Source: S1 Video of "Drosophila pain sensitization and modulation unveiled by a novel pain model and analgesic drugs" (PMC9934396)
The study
The authors express the human capsaicin receptor TRPV1 in the nociceptive multidendritic (md) sensory neurons of Drosophila with the Gal4/UAS system, expose larvae and adults to capsaicin, and test analgesic drugs on the adults. Wild-type flies have no known nociceptive reaction to capsaicin.

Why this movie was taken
It is part of the first test of the transgenic animals, done in larvae. The larvae are md-TRPV1(3): one copy of md-Gal4 and three copies of UAS-TRPV1. A brush soaked in 20 mM capsaicin solution is touched to the skin; the text gives abdominal segment five as the contact site. It is a single-panel colour video, 640 by 480 pixels, with a round field of view and several larvae. There is no fluorescent marker. The boxed word "Artech365" is an overlay and not part of the experiment. No clock or scale bar is visible in the frames supplied, and the frame interval is not stated; about half of the frames are duplicates. The caption mentions no control larvae.

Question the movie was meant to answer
How, if at all, do larvae expressing TRPV1 in md neurons respond when their skin is touched with capsaicin?

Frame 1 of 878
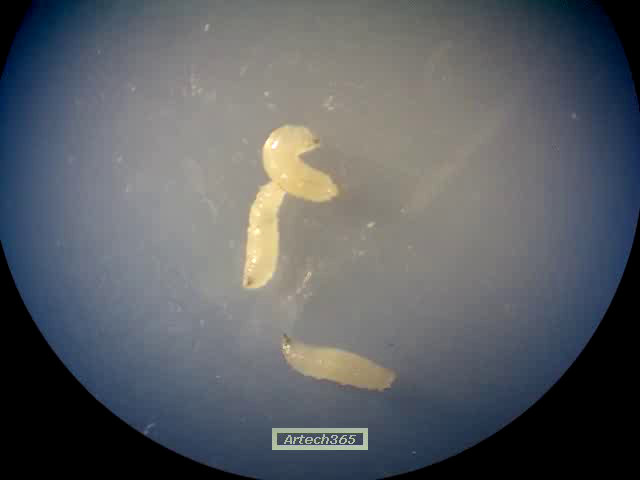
Three Drosophila larvae lie on the substrate, each a segmented tube of body-wall muscle under a thin cuticle. Beneath that cuticle, multidendritic (md) sensory neurons spread their dendrites over the epidermis. In other work, the class IV md neurons act as nociceptors: harsh touch or heat opens their channels, they fire into the ventral nerve cord, and circuits there drive sharp bending, corkscrew rolling and fast crawling, an escape known to help against parasitoid wasps.

Wild-type flies have no known nociceptive reaction to capsaicin. Here md-Gal4 drives three copies of UAS-TRPV1, so capsaicin that crosses the cuticle should open this cation channel, depolarise the md neurons and feed a chemical signal into the escape circuit. The brush will also press on the skin, so touch alone could contribute.

No brush is in view yet. One larva is bent into a tight C, its body-wall muscles probably shortened along the inner side, while a neighbour touching it and a third lying apart are nearly straight. The bend may be ordinary turning or a reaction to handling or to its neighbour; a single frame cannot show which, so it is not yet evidence of nociception. Dark mouthparts probably mark the head at the tapered end of the separate larva.

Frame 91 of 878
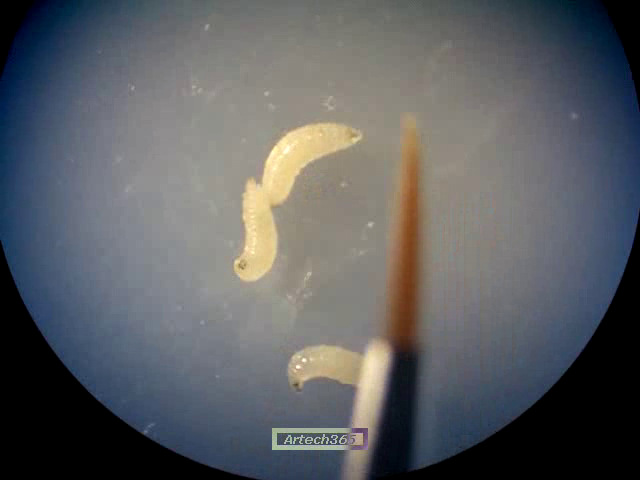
The larvae are still showing unprovoked exploratory movement, which gives a baseline for the capsaicin touch. The curled larva opens its C, first extending its presumed head end gradually, then swinging its rear round more quickly until it lies in a shallow arc against its neighbour. It began unbending before the brush appeared, so the earlier C was a reversible posture and needs no capsaicin to explain it. Probably its motor neurons relaxed the shortened inner-side muscles, letting the fluid-filled body straighten.

The separate larva draws in its head, then bends it to the opposite side. This resembles head casting, in which other larvae contract the anterior segments on one side to sample odour, temperature and touch before choosing a direction.

The brush is now in view, but its blurred shaft hangs above the substrate and its tip touches no larva. No larva rolls, so there is no sign yet that TRPV1 has driven the md neurons.

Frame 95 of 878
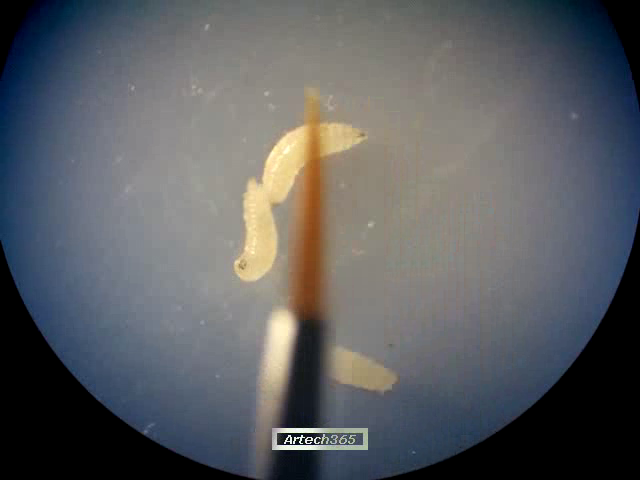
The larvae remain in their pre-stimulus state: the upper larva of the touching pair keeps the same shallow arc as the brush sweeps in over its body. Its tapered end, with the dark mouthparts, reaches forward only slightly. That is the scale of ordinary head probing by the anterior segments and needs no nociceptor drive. Its neighbour holds its posture.

The blurred bristles now cross the upper larva, but they appear to hang above it. They neither dent nor displace the body wall, so contact is not established. Without contact, capsaicin has probably not reached the md dendrites beneath the cuticle. The lack of rolling or sharp bending therefore says nothing yet about whether TRPV1 works in these neurons.

The separate larva's front is hidden behind the brush handle and only its rear is exposed, so its head bend cannot be followed.

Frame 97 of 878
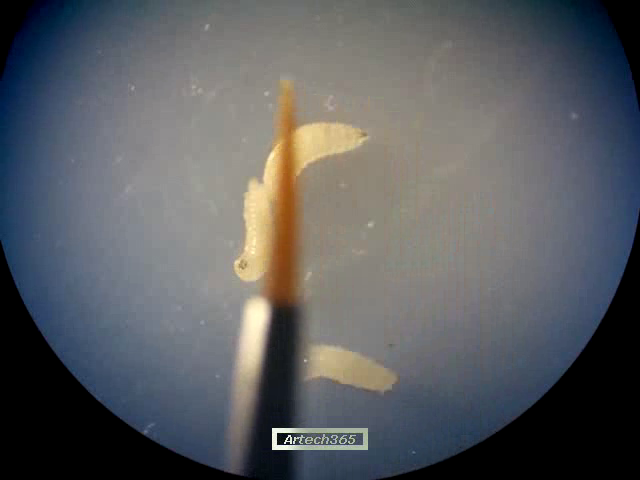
The larvae do not visibly respond over this very short interval, so there is still no sign that TRPV1 has driven the escape circuit. The upper larva keeps its arc and its dark mouthparts stay almost in place, while its neighbour holds its posture against it.

The brush has swept sideways over the upper larva's mid-body, towards the region where abdominal segment five probably lies. Its tip projects beyond the animal, and the body wall is neither dented nor pushed along. The bristles are therefore probably still passing above the cuticle, with capsaicin not yet delivered to the md dendrites. A very light touch cannot be excluded, nor can a delay while capsaicin crosses the cuticle.

More of the separate larva is exposed because the handle moved off it; its rear stays in place, and its hidden head still cannot be judged.

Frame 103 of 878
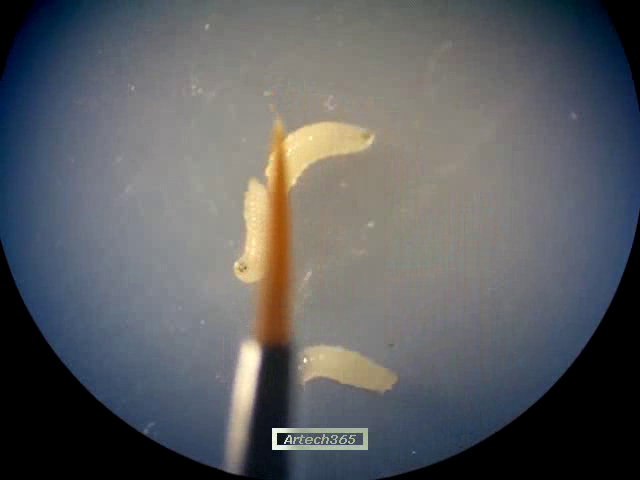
The larvae still show no escape response, but capsaicin delivery is probably close. The brush has drawn back so that its tip lies beside the outer curve of the upper larva's mid-body, and the fine bristles look sharper, suggesting they have come down nearer to the animal's level. Contact may be starting, but no dent or displacement of the body wall confirms it.

The upper larva extends its mouthpart end very slightly and rounds it off, while keeping its arc. This small anterior movement resembles its earlier probing, so it needs no TRPV1-driven firing of the md neurons, although a light touch could contribute.

The neighbour holds its posture. The separate larva's front is exposed again and still bent. It probably kept its head-cast posture while hidden, so its anterior muscles remain asymmetrically contracted without contact from the brush tip.

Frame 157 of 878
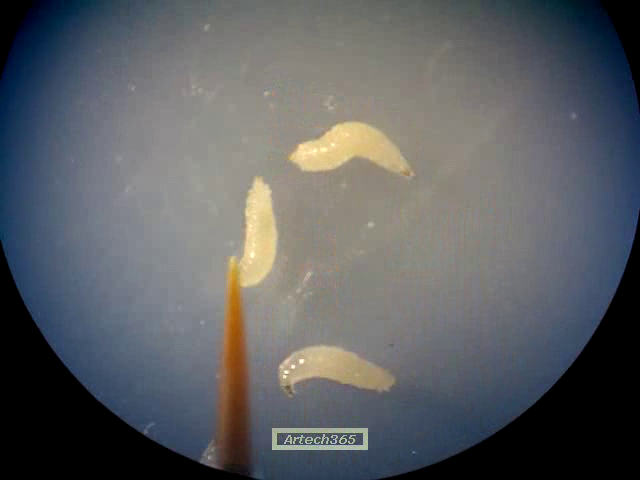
The upper larva starts to crawl away from its neighbour just as the brush crosses it. The sharper bristle tip lies over its rear half, near where abdominal segment five probably is. While it is there, the wrinkled rear draws up toward the head in a few frames and a gap opens between the two animals. Once the tip has slid off the inner side, a hump passes forward along the body, as expected of a body-wall contraction wave that travels from tail to head. The mid-body later humps again and the head end bends down to one side, as if the animal were also turning.

The timing makes a touch-evoked stride likely, and a trace of capsaicin acting on md neurons could contribute. However, the larva neither curls nor rolls, so crawling is all the brush could have evoked here. A stride that happened to begin then cannot be excluded.

The brush has moved to the neighbour, where its tip overlaps the end with dark spots, probably the head. The outline is not dented, so touch is likely but unproven, and the site is not abdominal segment five. That larva stays put. The untouched third larva keeps its head bent.

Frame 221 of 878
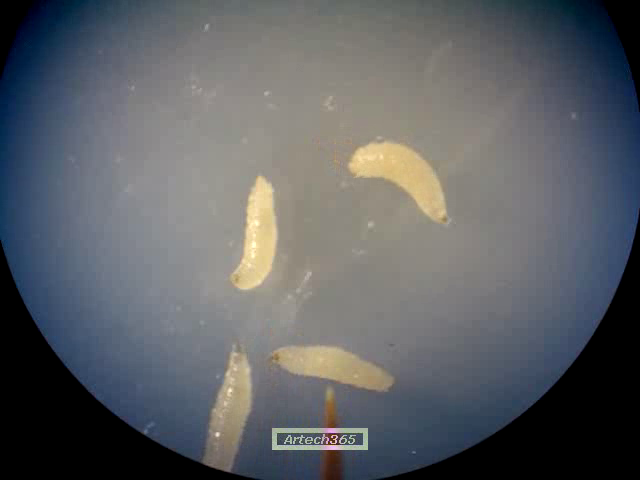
The larvae keep moving in ordinary exploratory patterns, and none rolls, so TRPV1 has not visibly engaged the escape circuit. The upper larva, untouched here, repeats its stride: the head extends and rounds off, and the rear draws up in steps. This supports the earlier reading of tail-to-head peristaltic crawling, now curving toward the side its head bends.

The brush overlaps the neighbour's mid-body, probably near abdominal segment five, yet that larva stays put after the brush leaves. Either the bristles missed the cuticle or too little capsaicin reached its md neurons.

The tip then crosses the front half of the separate larva, which keeps its bend until the brush has withdrawn and is returning. It then quickly straightens and swings its head outward, probably relaxing the shortened side. A delayed chemical response, light touch or spontaneous head casting could explain this. The returning tip now lies just beside its mid-body.

A fourth larva crawls in, probably head first, extending its narrow front toward the separate larva's head.

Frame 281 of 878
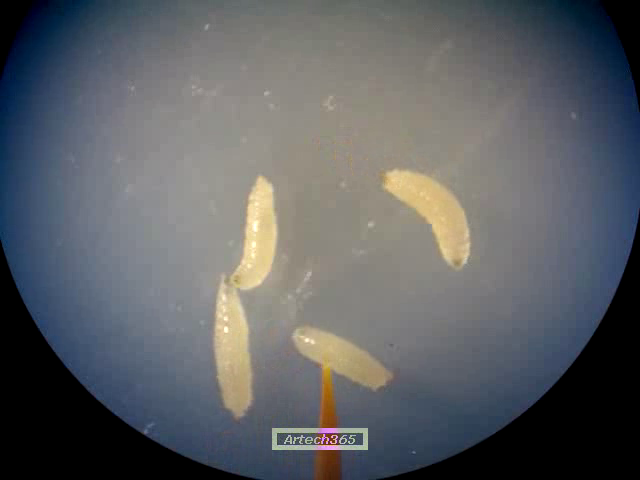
The separate larva pulls in its head and shortens its front, a reaction closely timed to the brush. Beforehand it was still probing, with its head stretched and turned outward and its dark mouthparts protruding while the tip lay against its flank. As the tip advances over the mid-body, the head withdraws and rounds off while the tail stays in place, and it remains withdrawn. Longitudinal muscles in the anterior segments probably shortened together.

Contact near abdominal segment five is now likely. Capsaicin opening TRPV1 in md neurons could drive this. However, wild-type larvae also contract their anterior segments when gently touched at the front (PMC3514245), so the pressing bristles alone could explain it. The fourth larva, which no brush has touched, also draws in its head and stretches it out again as it crawls, so the movement is part of normal probing too. There is no clear rolling yet.

The fourth larva then advances until its narrow front meets the spotted end of the stationary neighbour, which does not recoil, suggesting that such light contact is tolerated. The upper larva keeps up its curved peristaltic crawl, extending and then retracting its head without any brush contact.

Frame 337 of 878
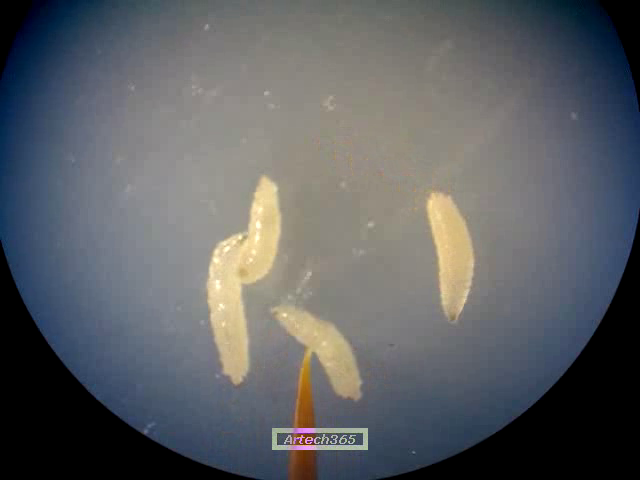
The separate larva recovers from its head withdrawal and then turns, ending in a shallow bend around the brush, still without rolling. Its mouthparts re-emerge while the tip stays at its flank, so the withdrawal was brief, as expected of a touch response. The head then swings away from the brush side and the rear follows in, probably part of a forward step. The fine bristles bend where they meet the flank, so contact is now firm. As the tip shifts with the animal, the body arcs gently with its inner side at the bristles, yet it still spans its full straight length.

Longitudinal muscles on that side may be shortening slightly. TRPV1-driven md firing is possible, but this is not yet the sharp C-bend that goes with nociceptive rolling in other work, and the pushing brush or ordinary turning could produce it.

The upper larva, not brushed here, straightens as it crawls, its dark, tapered end leading and its rear drawn along. The fourth larva, which no brush has touched, pushes along its neighbour and curls its head around it, showing that bending needs no capsaicin. The neighbour barely moves, so it still appears to tolerate this contact.

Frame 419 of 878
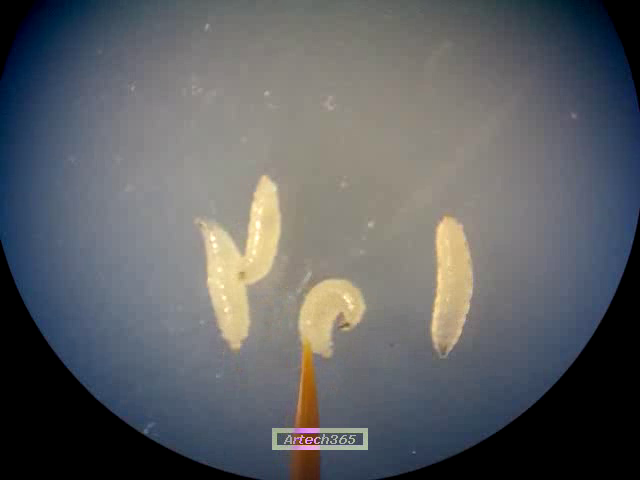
The separate larva now curls deeply and then turns over, the first movement here that resembles part of a nociceptive roll. With the brush near its flank, it repeatedly draws in its rounded head and stretches it out again, reaching the pair of touching larvae. It then bends sharply into a C with the bristles in its hollow, probably by shortening longitudinal muscles along that whole side. In other work, nociceptor drive evokes such C-bends with or without rolling (PMC5869015).

With the tip at its rear, the C tips on edge. The body shows as a bar no longer than the C, about two thirds of its straight length, and the dark mouthparts cross its upper face from one edge to the other. The C then lies flat with its hollow on the opposite side. The larva therefore stayed curled and turned about half a turn on its long axis, rather than relaxing and bending the other way.

TRPV1-driven md firing could produce this. However, in optogenetic rolling, contraction passes around the body so that muscles enter and leave the inner curve (PMC13615696). Here the curl seems to go over as one piece, so the brush may have levered it.

The fourth larva uncurls from the stationary neighbour, extends its head away, then draws up its rear in a forward stride. The upper larva crawls on nearly straight. Neither bends so tightly here.

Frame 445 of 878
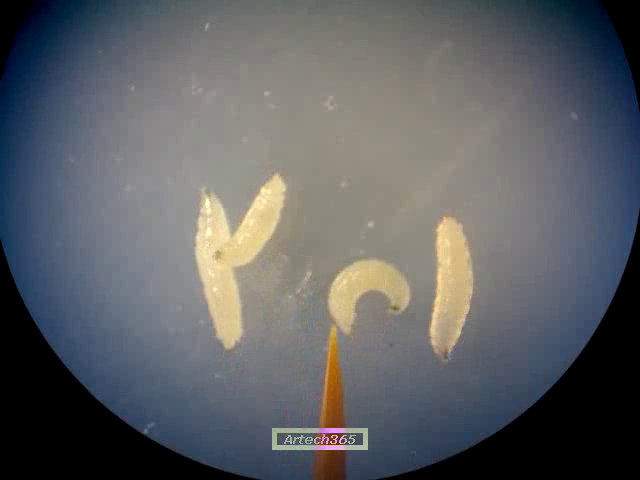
The touched larva partly releases its tight C and does not visibly turn over again, so its half-turn has not grown into repeated corkscrew rolling. Its head sweeps out from close to the tail, reaching outward with protruding mouthparts before rounding off again. The inner-side muscles have probably relaxed in part while the anterior segments extended.

The body then shifts steadily away from the brush, still curved, with its rear following. A crawling stride, a push from the tip that stays at its rear, or both could move it. The mouthparts stay on the same arm and the hollow on the same side, so no large rotation is needed. The sustained curvature fits TRPV1-driven md firing, since in other work nociceptor drive can hold larvae in a C-shape without rolling (PMC5869015), but continuing mechanical contact explains it equally well.

Among the larvae not brushed here, one of the touching pair extends its head while its partner's spotted end shifts across its body, without recoil. The isolated larva barely moves. Sustained strong bending is therefore confined to the touched animal here.

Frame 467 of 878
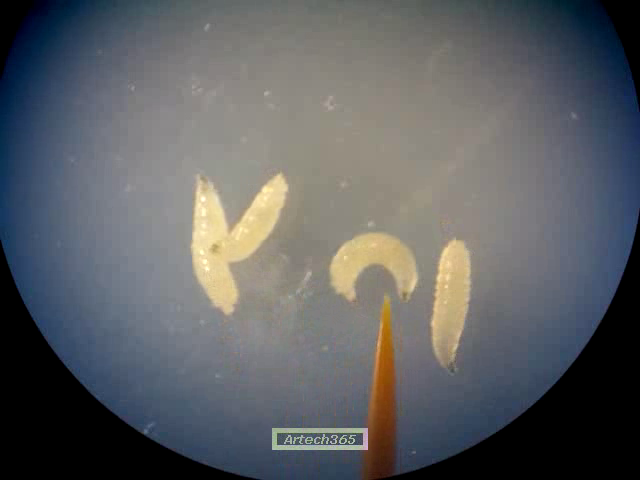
The touched larva keeps a strong bend even after the brush loses clear contact, which weakens the earlier view that continuing mechanical contact explains it equally well. Its rear slides clear of the tip and the C tightens briefly, so longitudinal muscles on the inner side are probably still being driven. It then opens into an arch as the head extends. Lingering capsaicin acting on TRPV1 in md neurons could sustain this output, but so could an after-effect of touch or ordinary turning.

When the tip next reaches its head, the larva shows no withdrawal like the earlier one; contact may be too light, or the bending program may override it. It holds the arch as the tip moves between its ends. It shows no clear roll.

The isolated larva, which the brush left long before, draws up its rear, then extends its head. One of the touching pair also pulls its rear forward as its head advances. Both strides fit ordinary peristaltic crawling, unlike the touched larva's sustained curl.

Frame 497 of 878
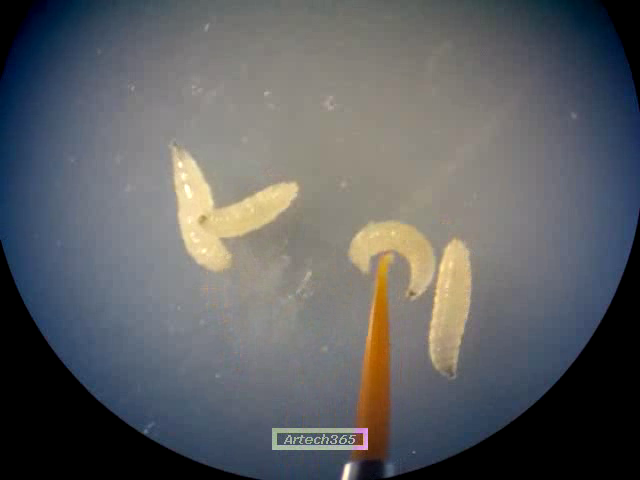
The touched larva now makes its fastest whole-body movement so far, closely timed to brush contact near its middle. Its arch is opening when the tip reaches the inner side; the rear then extends and sweeps rapidly inward, blurring the body while its neighbours stay sharp. The larva ends curled around the bristles, then loosens slightly as the head reaches out. Longitudinal muscles along the inner side have probably contracted together.

An earlier mid-body touch drew only head withdrawal, so the reaction is stronger. Capsaicin-opened TRPV1 driving md neurons could explain this, as nociceptive circuits produce such thrashing in other work, but firmer or repeated touch could too. The blur could hide a partial roll; no full rotation can be followed.

One untouched larva in the pair extends its pointed head, then draws up its rear, as in peristaltic crawling. Its partner pivots while their contact persists, and the isolated larva only probes slightly. None thrashes.

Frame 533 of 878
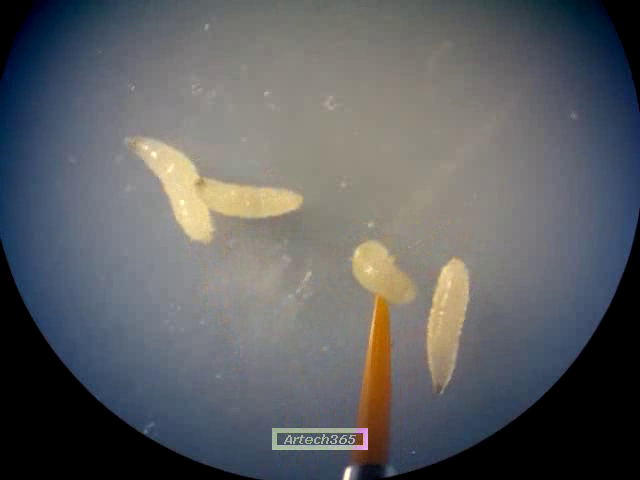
The touched larva reverses its bend under the brush, apparently by switching the side that contracts. It first presses toward the isolated larva while curled round the bristles, and its rear opens step by step. Its body then quickly becomes a blurred bar across the tip. This bar is close to the animal's full straight length, so the C was released rather than tipped on edge as in the earlier half-turn. The rear then curls to the opposite side, leaving the outer curve against the brush, and tightens steadily into a compact comma. Longitudinal muscles on the new inner side are probably contracting strongly.

Bending away from the touched side fits withdrawal driven through TRPV1 in md neurons. However, the bristle tip juts out past the far side of the body, so the larva lies across the brush, and pressure or leverage remains an alternative. Its head end is out of focus and probably raised, so some tilt of the body cannot be excluded.

The isolated larva, apparently bumped by the curled animal, shortens and then moves a little away in an ordinary stride. One of the touching pair draws in its head and rear, then extends its head sideways; neither it nor its partner curls.

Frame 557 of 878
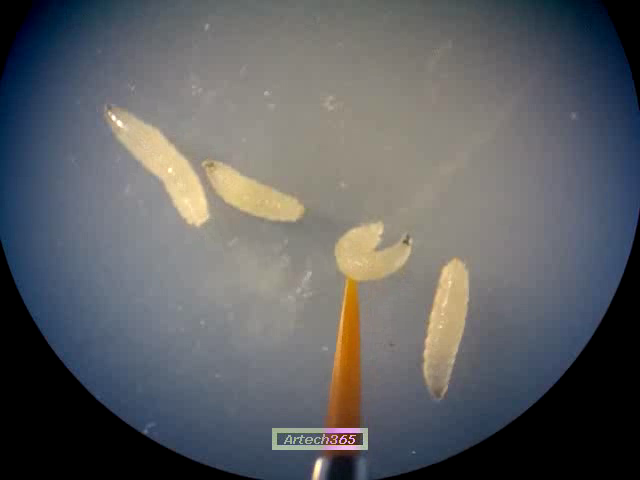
The touched larva opens its compact comma and rebuilds a deep C, with its outer curve held at the brush tip. It first becomes a short, nearly straight bar, then its ends draw steadily together on the side away from the bristles, and its dark mouthparts emerge last. The bar looks shorter than the straight neighbours. The body may therefore still have been shortened, or curled out of the plane and turning about its long axis until the C lay flat. That turn would be part of a roll, and the earlier comma may have been partly a tipped C, but no landmark shows full rotation.

Curving away from the contacted side fits md-driven withdrawal through TRPV1. However, the larva shifts along with the tip, so pushing or wet bristles clinging to it could help turn it.

One of the touching pair extends its head and crawls off, its partner pivots and a gap opens, while the isolated larva barely moves. Deep curling remains confined to the touched animal.

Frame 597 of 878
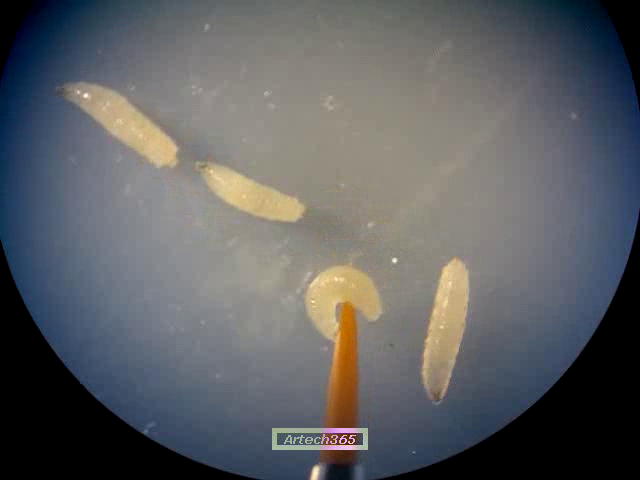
The touched larva turns over while curled, probably twice, which strengthens the case for a rolling component. The C first collapses into a brief blur, and when it reopens as a V the longer arm stands where the tail end had been. By the end the blunt tail end occupies the arm that held the mouthparts at the start, so head and tail have swapped places, as they would if the curl flipped over.

The V then becomes a short bar across the bristles. The bar thickens and lies down as a C whose hollow now clasps the tip instead of facing away from it. The bar is only about as long as the C is wide, some two thirds of the straight body. The animal was therefore probably still curled and seen edge-on, its bent-side muscles contracted as it turned about half a turn on its long axis. A dark paired structure shows briefly at the edge of the bar away from the brush, probably mouthparts of a head tucked beneath it, though the bristle tip lies close to that spot.

TRPV1-driven md firing fits this well. However, the brush stays in contact and may have levered the body, and the head is lost from view for much of the movement. The leading untouched larva strides away from its partner; the other two barely move and none curls.

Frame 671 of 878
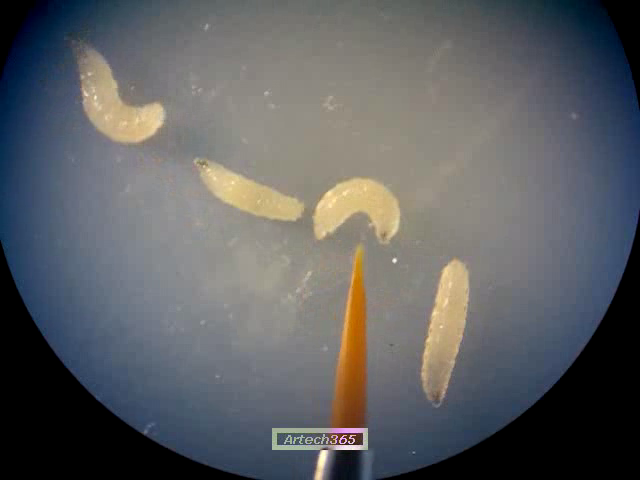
The touched larva turns over once more while curled, then swivels around the brush and loosens into an arch that it holds with the tip just clear. Early on, its mouthparts lie on the brush side, cross the upper face of the body within a few frames and reach the far side, and the hollow flips from clasping the bristles to facing away. With the body still short, this is about another half-turn on the long axis, and the second that can be followed by the mouthparts. The bristles touch it throughout, so active rolling and leverage remain hard to separate. The mouthparts then stay on one arm while the C tightens and turns in the plane of the substrate, so this later reorientation needs no roll. Its rear lingers at the tip as the head reaches out, and pushing or clinging bristles may have helped turn it.

Bending that outlasts contact fits residual capsaicin acting on TRPV1 in md neurons, but an after-effect of touch remains possible.

The leading larva, not touched here, casts its head from side to side and then quickly bends its rear half into a marked curve. Strong bending is therefore not exclusive to the brushed animal, although only that one has turned over. The other two larvae barely move.

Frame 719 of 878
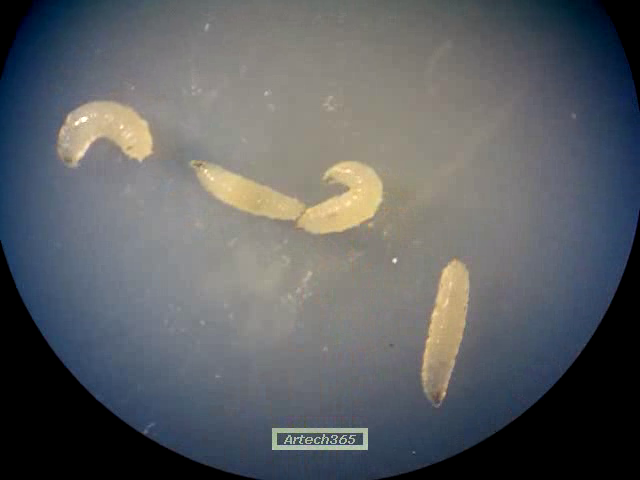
The touched larva turns its head away from the brush and keeps curling after the brush leaves. As the tip approaches its inner side, it opens its arch and extends nearly straight. With the bristles against its front half, the head then swings to the opposite side and hooks back toward the tail, while the rear stays almost in place. Longitudinal muscles on the far side of the anterior body probably contract as those on the brush side relax. Unlike the earlier short bars, the body passes through its full straight length, so this reversal needs no roll.

Bending away, then holding the curl without the brush, fits md neurons driven by lingering capsaicin through TRPV1; a touch-triggered turn remains possible.

The leading larva, not brushed here, straightens and then steadily curls its head round into a deep C, its ends drawn to about 70% of its straight span, which is nearly as tight as the touched animal's C. Deep curling is therefore not exclusive to the touched animal, so posture alone cannot prove nociception. The other two larvae barely move.

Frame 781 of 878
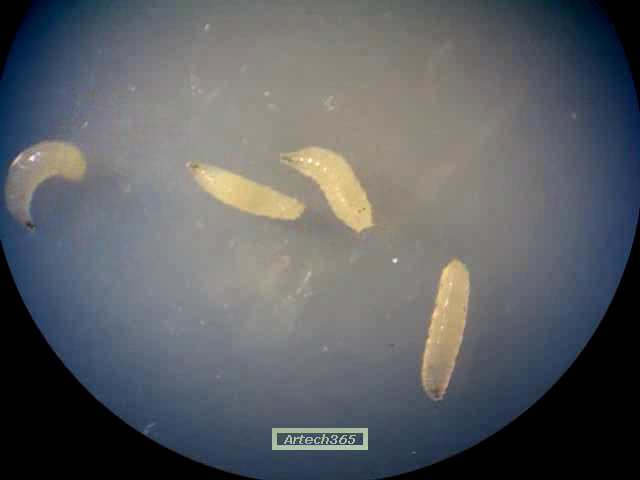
Two deeply curled larvae open up with no brush in view, so neither curl is a fixed contraction. The brushed larva, lying behind the quiet one, holds its C for a while after the bristles have gone. It then swings its rear out quickly until it is nearly straight, probably as the inner-side muscles relax. It extends its mouthparts toward the quiet larva, tucks its rear sharply inward and within a few frames flicks it out again.

A curl that outlasts contact, followed by a renewed rear tuck, argues against immediate pressure as its only cause. Residual capsaicin opening TRPV1 in md neurons could supply the drive, but so could an after-effect of touch or spontaneous turning.

The leading larva near the edge, which the brush tip has not touched, makes similar moves. It reaches out with its mouthparts, draws its rear forward and straightens as it crawls off. It briefly swings its rear to one side, straightens again, and then its rear sweeps rapidly inward to form a comma. Fast rear curls and alternation of crawling with bending therefore are not capsaicin-specific signatures here, unless capsaicin has reached this larva by contact. The other two larvae barely move.

